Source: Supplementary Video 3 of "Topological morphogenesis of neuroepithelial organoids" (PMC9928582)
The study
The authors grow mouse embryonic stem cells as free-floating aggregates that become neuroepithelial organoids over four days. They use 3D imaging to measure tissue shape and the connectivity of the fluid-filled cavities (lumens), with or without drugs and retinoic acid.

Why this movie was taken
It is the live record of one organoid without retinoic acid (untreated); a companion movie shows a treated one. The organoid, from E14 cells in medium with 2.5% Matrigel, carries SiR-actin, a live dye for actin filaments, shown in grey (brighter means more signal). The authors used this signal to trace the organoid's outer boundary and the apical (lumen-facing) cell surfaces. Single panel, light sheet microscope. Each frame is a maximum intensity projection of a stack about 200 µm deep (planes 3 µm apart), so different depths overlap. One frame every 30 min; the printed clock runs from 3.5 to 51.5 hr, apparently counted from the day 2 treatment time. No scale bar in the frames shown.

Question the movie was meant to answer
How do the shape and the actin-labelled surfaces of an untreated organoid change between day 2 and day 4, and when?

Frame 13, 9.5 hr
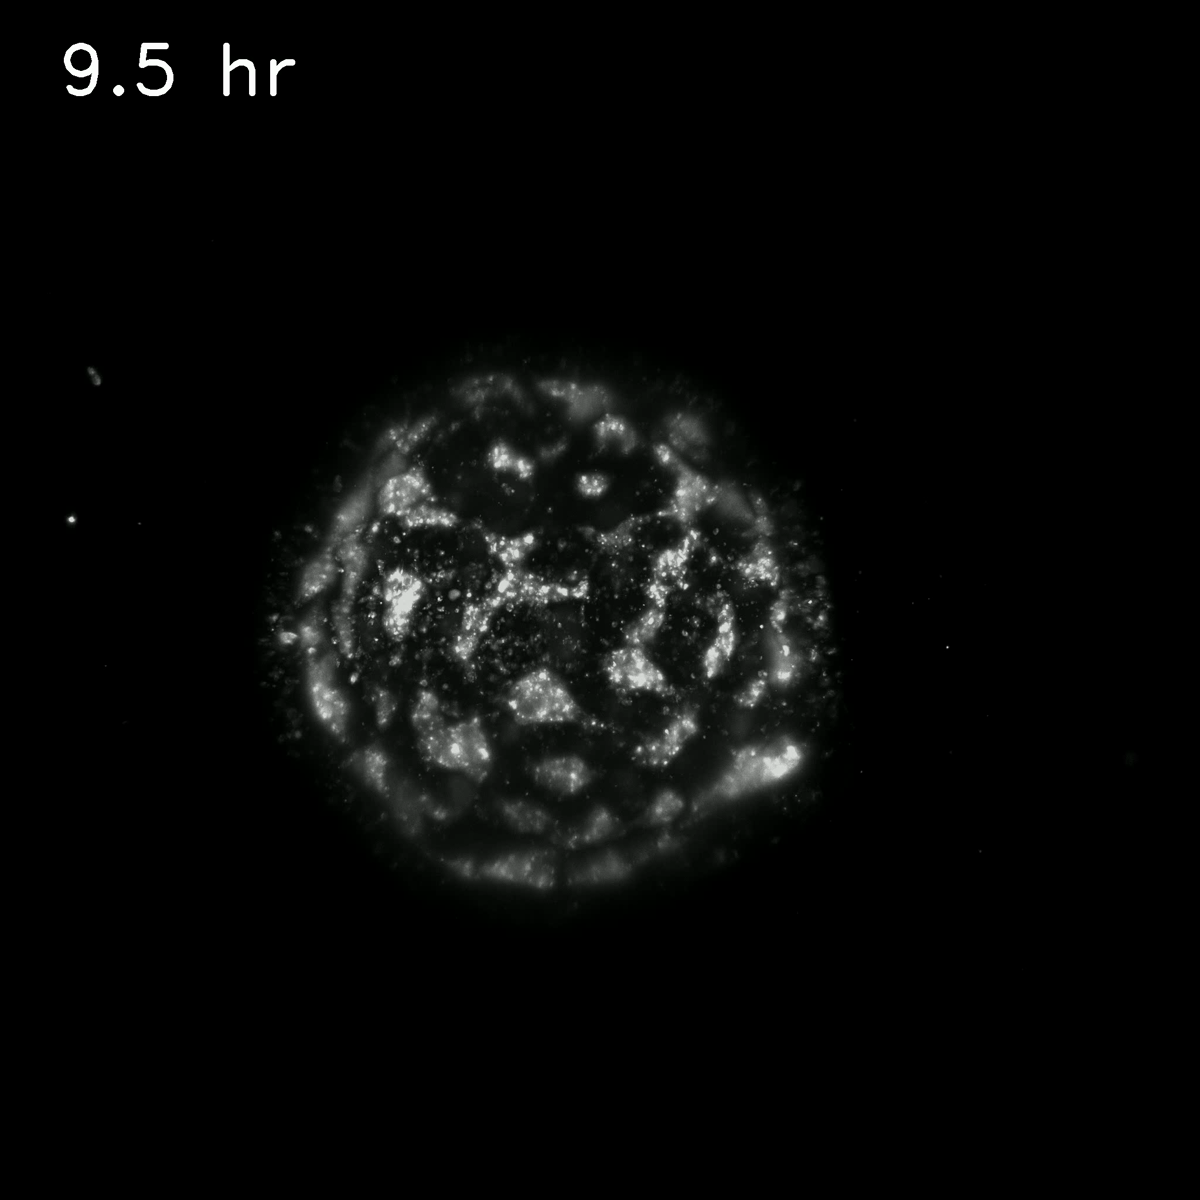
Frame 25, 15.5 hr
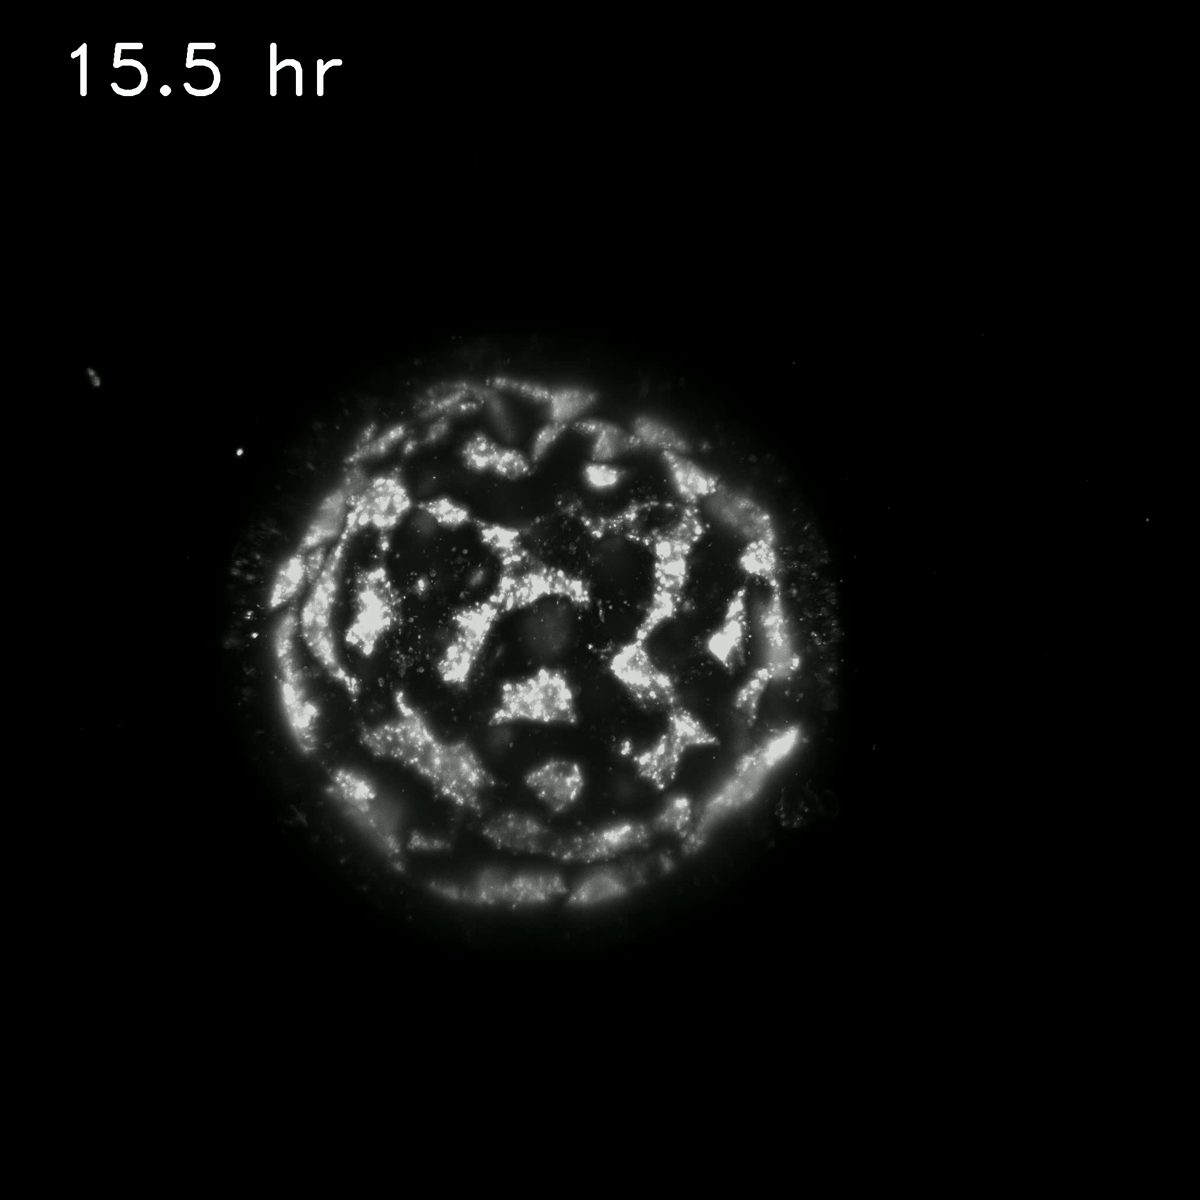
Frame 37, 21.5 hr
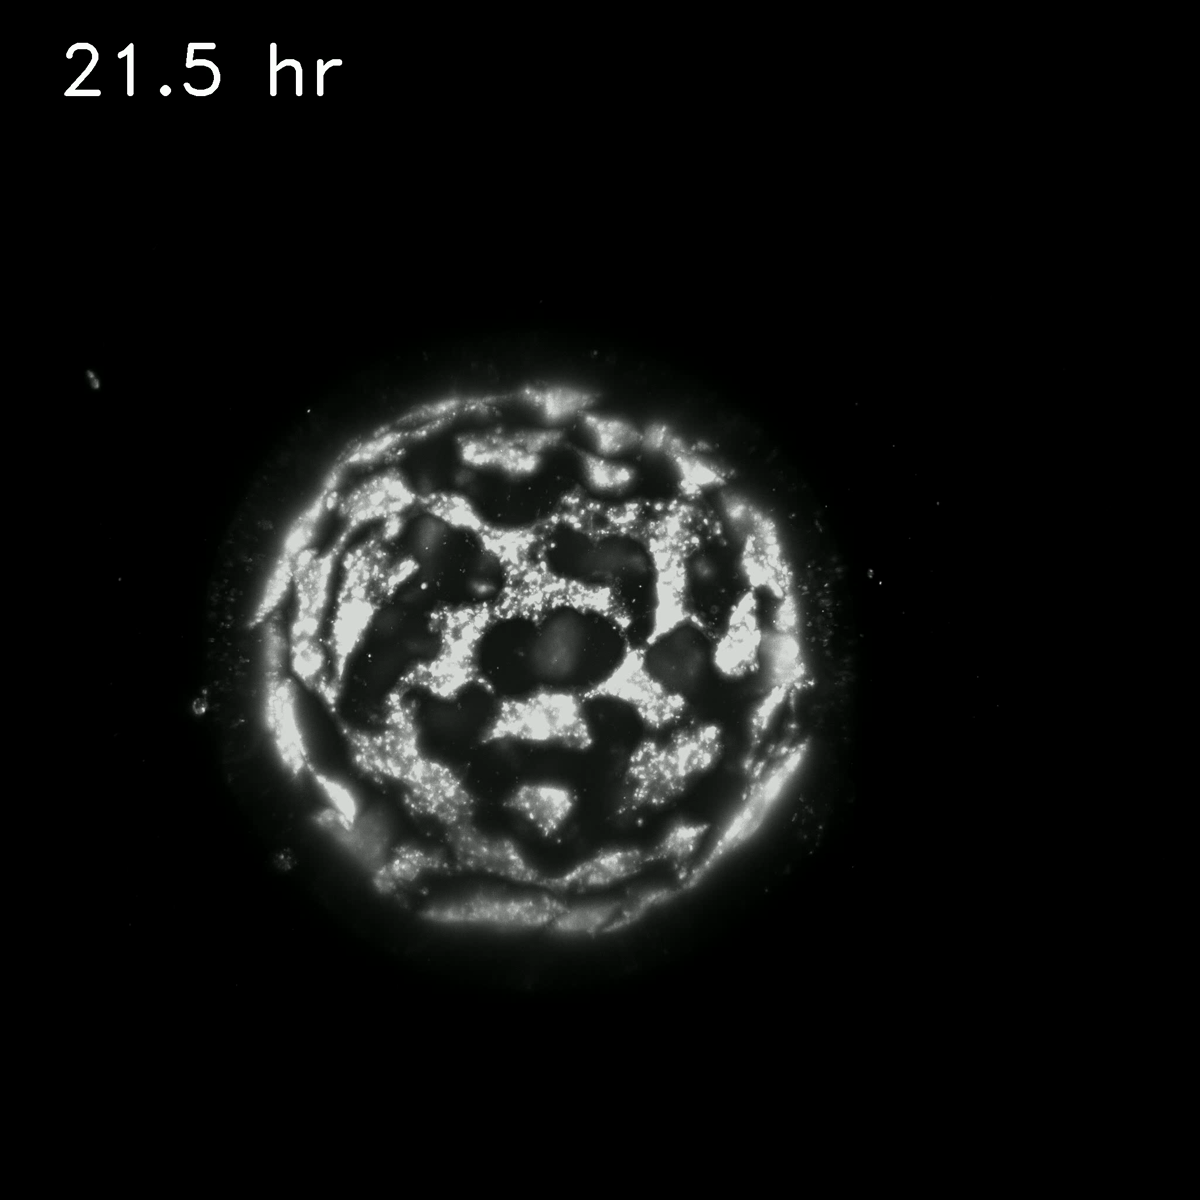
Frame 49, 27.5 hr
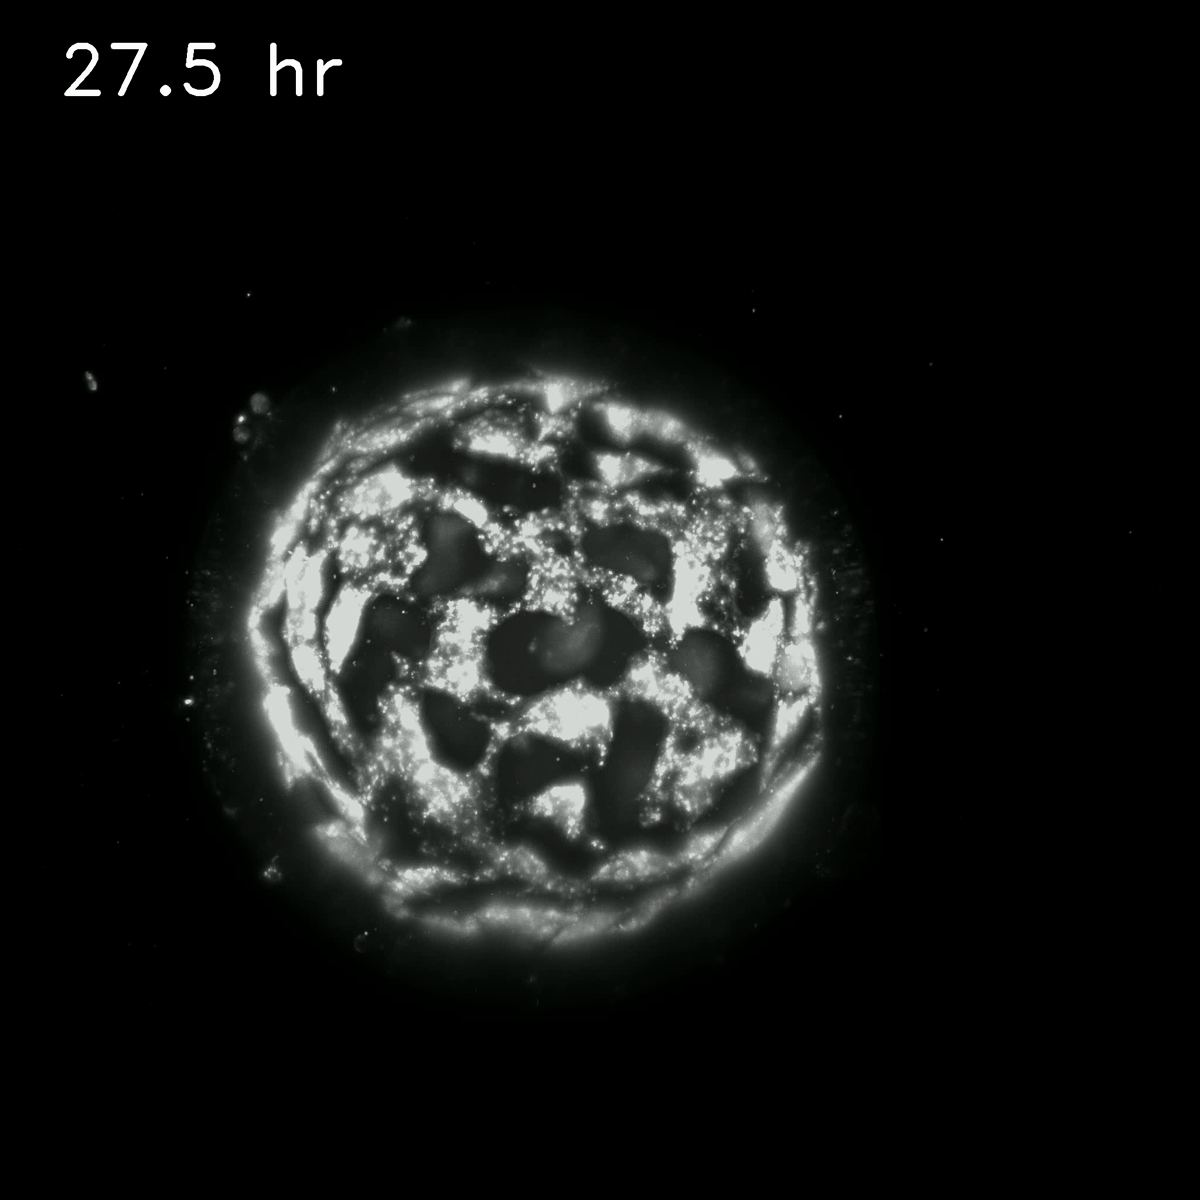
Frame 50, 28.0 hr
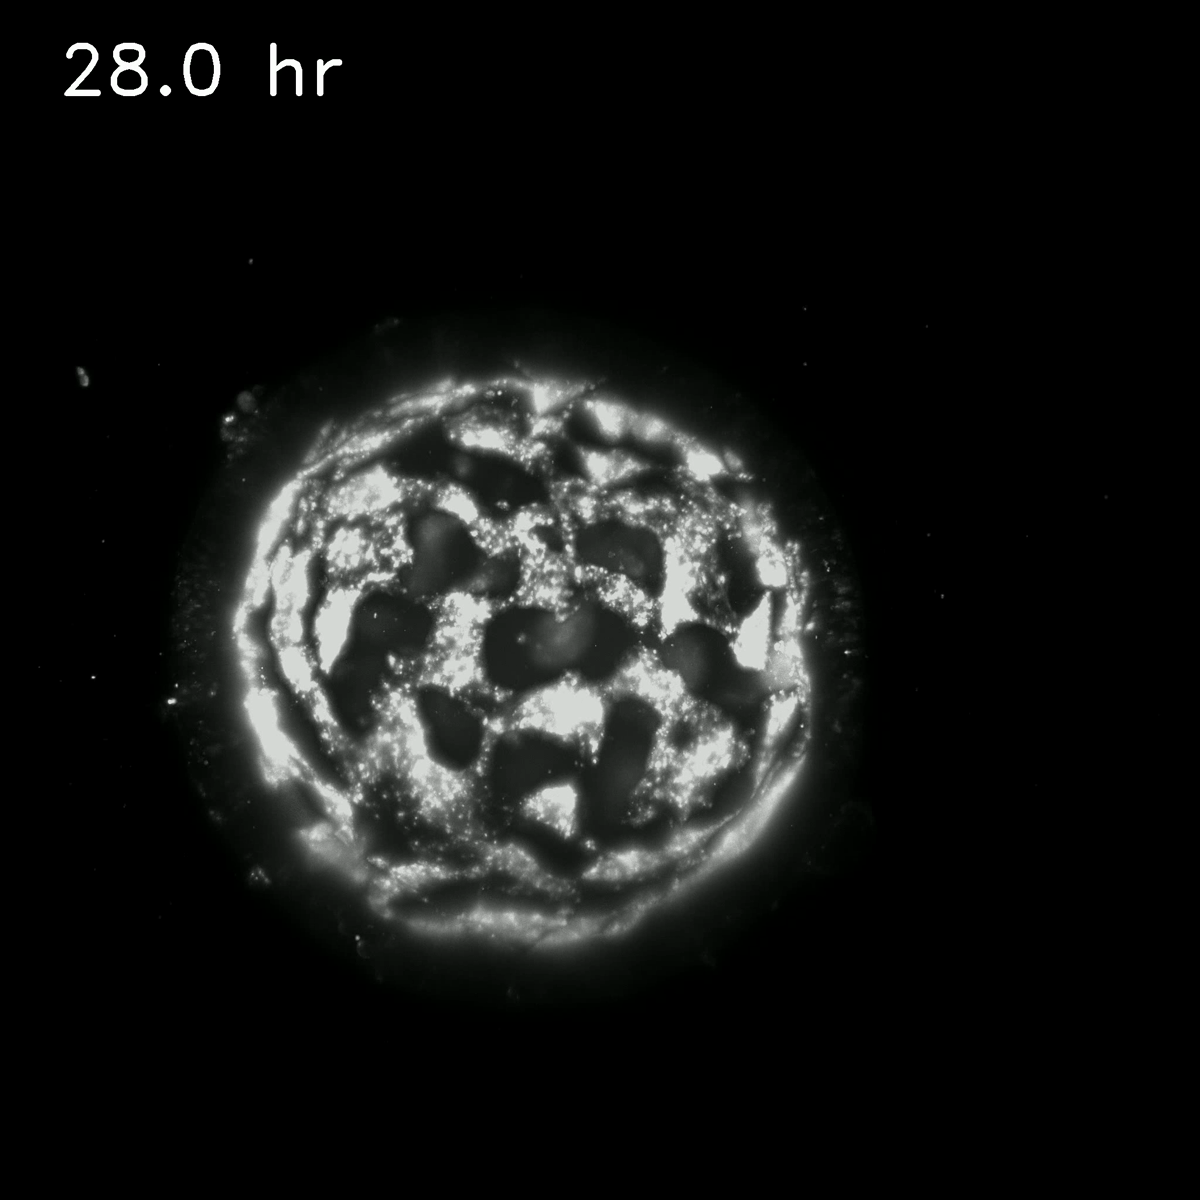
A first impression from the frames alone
Thin beaded actin strands come before broad apical sheets at new links. Several links first appear as single-file strings of puncta. One loop beside the upper chain is visible from about 10 to 15.5 hr, and fine lines border the central gap and approach the chain's waist at about 17 to 22.5 hr. Some of these places later become broad granular surface, while other strands disappear. The strands follow smooth curves around the gaps. They could be narrow lumen necks, rows of apical junctions between groups of cells, or contractile cables outlining a future fusion. A strand-first route would mean that domains join along selected lines instead of by fronts spreading evenly.

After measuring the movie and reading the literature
Thin beaded actin lines precede some cavity links
In one live mouse neural organoid, 8 of 14 thin beaded actin lines seen bridging neighbouring cavity-facing patches were later counted as broad surface and 6 were not, so such a line marks a possible but not a certain site of joining.

What is missing comes first. Two tests that could overturn the reader's idea were not run: scoring every new link backwards for a prior strand, and comparing strands with equally bright spots that are not lines. Depth and lumen content cannot be read from a projection. The claim kept is therefore narrow.

An untreated neuroepithelial organoid begins with many small actin-rich patches that merge into a perforated shell. Thin beaded strands are present between some patches, as the reader said. At the left border of the central gap there is no narrow line at frames 23-27, beads at frame 29 and a single-file row about 4-5 µm wide at frames 31-37, which then widens unevenly to 14-15 px. The small loop beside the upper chain is clear at about 10-15.5 hr and later fills with granular signal by eye. Drift and saturation do not explain these.

A detector found 14 bridging strands. Eight of 14 sites were counted as broad surface at one or more checkpoints and six at none. Against strand-free gap points of the same width the figures were 29% and 6% at 4 h, 57% and 12% at 8 h, and 43% and 21% at 12 h. The clearest case bridged a 58 px gap. Against the idea, the left-border site scored as surface only at 8 h, the loop's upper arc never did, the waist-right thread stayed thin, and strands at three later start frames showed no pixel enrichment.

In the one treated organoid, strands of the same form occur, but 10% against 20% became surface at 8 h and 40% against 23% at 12 h. Pixel counts there were 33% against 17%. The predictive value is thus shown in one organoid and does not clearly repeat.

The simplest reading is an early, narrow neck of apical fusion. The source paper already shows mesh fusions starting as necks (Fig. 2f,g). Its coarse voxels could miss such a strand, but I failed to time this. Strands were two to three times brighter than controls, and any merger must begin at a thin contact, so both brightness and geometry remain live rivals. A contractile cable is untested.

Other papers opened in part describe lumen fusion by junction breakage, cell motion or lumen tracking. What remains new is the beaded form and mixed fate of the strands. Joining along selected, pre-laid lines is only partly supported.

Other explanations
1. Geometric triviality: merging bright regions must first touch at a thin contact. About 20% as the whole explanation, and partly true of every case. For: short strands (12-14 px). Against: beads in mid-gap before a continuous row, examined closely in 1 of 14 (left border), and a 58 px gap bridged.

2. Contractile cable around a tissue column. About 10%. For: strands follow smooth curved gap borders. Against: beads rather than a continuous band. Untested: myosin and recoil. The paper's ROCK inhibition reads out whole-organoid shape, not strands.

3. Projection artefact or chance alignment of actin specks. About 10%. For: early frames are densely speckled and some early detections look like chance lines; depth cannot be checked. Against, for the named links: persistence over several frames.

4. Rising dye signal turning strand into sheet. A partial contributor: the threshold was reset per frame, and some sites widened at half maximum, but brightness was not matched.

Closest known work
Nearest: PMC9928582 (source, opened): the same organoid, apical lobules fusing through narrow necks in meshes (Fig. 2f,g). What is left as new: the beaded form in raw actin, persistence of strands, and their mixed fate (8 of 14 v 6 of 14).

PMC12238380 (opened, passages only): lumen fusion in MDCK, pancreatic and epiblast spheroids, with SiR-actin in epiblasts; fusion by junction breakage or cell motion. Same: live merging of lumens. Differs: few lumens per cyst; no beaded strand in the passages read.

PMC12390842 (opened, passages only): light-sheet brain organoids with tracked lumen fusions. Differs: lumen-scale tracking, no strand in the passages read.

PMC8329733 (abstract only): apical bulkheads inside hepatocyte lumens, not links between domains.

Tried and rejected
Tests needed and status:
- Strand against equal-width gaps: run; for in the untreated movie, mixed in the treated one.
- Brightness-matched non-line control: not run.
- Retrospective score of every new link: not run.
- Depth and lumen content: cannot be run on projections.
- Significance: none computed; control points are not independent, and fate relies on optical flow, which can drift over 12 h.

Rejected or failed: log-intensity ridge filter marked the whole speckled background, replaced; first mesh alignment gave no output, repeated; mesh frame offset from stage jumps failed and correlation gave offsets of 4 and 6 frames, so no mesh lag is claimed; mesh-gap timing gave no output. All 40 calls were used. Searches match titles and abstracts only.

